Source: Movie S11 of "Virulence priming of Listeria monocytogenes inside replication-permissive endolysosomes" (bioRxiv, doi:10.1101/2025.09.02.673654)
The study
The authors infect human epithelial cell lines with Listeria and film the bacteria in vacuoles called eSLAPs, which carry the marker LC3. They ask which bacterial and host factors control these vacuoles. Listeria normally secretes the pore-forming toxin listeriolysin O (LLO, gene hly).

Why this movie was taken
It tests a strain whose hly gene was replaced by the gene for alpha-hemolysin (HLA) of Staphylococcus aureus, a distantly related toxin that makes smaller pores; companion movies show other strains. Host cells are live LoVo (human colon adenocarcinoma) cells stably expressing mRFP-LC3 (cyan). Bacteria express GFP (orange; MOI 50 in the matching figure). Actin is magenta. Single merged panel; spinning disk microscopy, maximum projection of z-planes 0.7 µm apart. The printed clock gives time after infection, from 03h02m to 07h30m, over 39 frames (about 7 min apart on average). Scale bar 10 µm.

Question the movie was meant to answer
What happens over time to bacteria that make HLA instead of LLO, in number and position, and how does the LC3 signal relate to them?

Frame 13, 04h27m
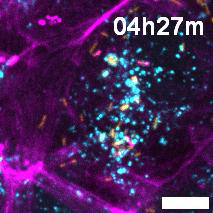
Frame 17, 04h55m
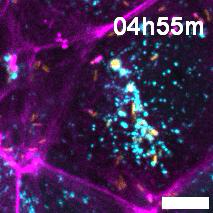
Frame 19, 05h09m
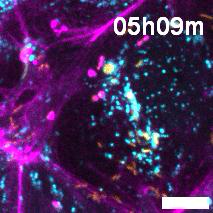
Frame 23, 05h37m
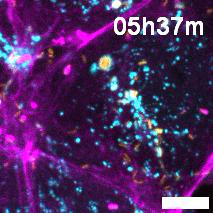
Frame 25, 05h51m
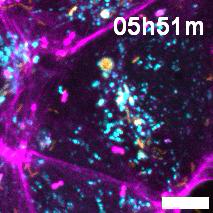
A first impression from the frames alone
One vacuole of HLA-producing bacteria grows for over three hours without opening or slowing. Frames: the GFP core stays round and bright while widening from about 2.0 µm (04h27m) to 2.5 (05h37m), 3.2 (06h34m) and 3.9 µm (07h30m). The implied volume rises about sevenfold with no plateau. Known: Listeria without LLO persists in LoVo vacuoles but does not grow there (PMC7580998). Inference: small HLA pores may give enough leakage for growth (nutrients, or blocked acidification) without the large lesions that would end in escape. If so, permeabilising the vacuole for growth and breaking out of it are separable toxin functions. Swelling or vesicle fusion could contribute, and this is one vacuole.

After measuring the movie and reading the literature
HLA bacteria's vacuole grows as normal ones do
One vacuole of Listeria making a small-pore staphylococcal toxin instead of its own really grows about seven- to ninefold in volume over three hours without opening, but its pace lies within the range of normal-strain vacuoles, another vacuole of the same strain bursts in the same cell, and the paper already shows this very vacuole.

What cannot be tested comes first. The movies include no toxin-less or pore-dead strain, and bacteria inside the vacuole cannot be counted, so this movie cannot show that HLA pores cause the growth. Even the paper's haemolysis test covers only wild type and the PFO strain.

Listeria can multiply inside a damaged, LC3-marked vacuole of epithelial cells, and normally needs its own toxin, LLO, to do so. The first reader saw one vacuole of bacteria making the small-pore toxin HLA grow for over three hours, and proposed that small pores allow growth but not escape.

The growth is real: about 1.95 µm at 04h27m, 2.5 at 05h37m, 3.2 at 06h34m and 3.9 at 07h30m. Volume rises about seven- to ninefold, doubling every 50-62 min. There is no plateau, although relative growth is slower after about 05h50m than just before. The core stays bright and packed, which favours multiplying bacteria over swelling, but the display is near saturation.

'Without opening' means less than it seems. Of two HLA vacuoles that could be followed, one bursts at 03h31m in the same cell, and its released rods gain actin. A long closed phase is not special either: a wild-type vacuole in Movie S8 stays closed from 02h47m to at least 06h31m. One vacuole still closed when filming ends says nothing firm about pore size.

The pace also looks ordinary. Three wild-type vacuoles double in volume in 57-61 min and one PFO vacuole in 57 min, against 50-60 min for HLA with the same estimator. A second estimator spreads wider (wild type 56-78, PFO 45-54), so I claim only an overlapping range. All are faster than published bacterial doubling near 100 min, wild type included, so that offset is no sign of extra swelling with HLA. A size step at frames 22-23 may be a fusion. The vacuole may be a resealed remnant of the burst one or a separate neighbour.

The source paper already has the result. Fig 3G arrows this same vacuole at three times. The text reports HLA-supported replication, and the Discussion argues that small solutes suffice for enlargement while phospholipase PlcB mainly breaks the vacuole. The nearest other paper, PMC7580998, showed in 2020 that LLO is needed for this growth.

What remains is a rough rate comparison across toxins, with one vacuole each for HLA and PFO. Observation confirmed; interpretation partly supported and largely the authors' own; low added interest.

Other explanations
1) Swelling at constant bacterial number (about 8%). Against: core brightness does not fall and texture stays packed, but near-saturated projections cannot exclude it. For: 50-62 min is shorter than published doubling (102.2±36.3 min in eSLAPs, 96.3±13.0 in cytosol; about 80 min in the preprint). Wild-type vacuoles here show much the same offset, so it points to my measure or conditions rather than to HLA.
2) Fusion with other bacteria-bearing vacuoles (sole cause about 5%; a contribution about 25%). For: step at frames 22-23 (volume about 1.5x, summed orange 1.2x) and touching LC3 bodies. Against: no incoming orange body seen; steady growth afterwards.
3) Focus or projection artefact (under 3%). Against: maximum projections, agreeing size measures in two channels.
4) Origin as a partly emptied, resealed remnant of the vacuole that burst at frame 5 (about 25%; compatible with the best explanation). For: a round yellow LC3-positive spot beside the spilling rods, and an LC3-bright body there in frames 6-10. A pre-existing neighbour fits equally well at 7-min sampling.

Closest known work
Nearest apart from the source: PMC7580998 (opened). Same: LoVo cells, same compartment, volume-based exponential growth (about 102 min doubling), hly-deleted bacteria persist without growing, lifetime not correlated with LLO amount. Differs: no HLA or PFO. That paper also reports that a nearly non-haemolytic LLO still allowed growth, so residual activity or a pore-independent role was left open. PMC8746789 (opened): PrfA inhibition gives extensive growth in spacious macrophage vacuoles; different trigger and cell. PMC5632962 (opened): S. aureus alpha-toxin induces LC3/Rab7 tubules from phagosomes, linked to replication; different bacterium. PMC8013776 (abstract only): S. aureus replicates in LC3-labelled phagosomes before escape. Left as new after the source preprint: only a rough rate comparison between toxins.

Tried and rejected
White spheres in the upper cell as further HLA vacuoles: areas jump as they merge with saturated signal; no conclusion, so the number of non-growing HLA vacuoles is unknown. Exponential versus linear-diameter growth: undecided. Orange intensity as a bacterial count: rejected, near saturation. S9 wild-type vacuoles: rough sizes only, 1.73 to 2.66 µm (frames 1-13) and 2.26 to 2.96 µm (frames 1-10), contaminated by dense LC3; not used for rates. PFO frames 20-22 excluded because the vacuole was opening. A claim that rates are identical across toxins was dropped after the equal-area estimates.

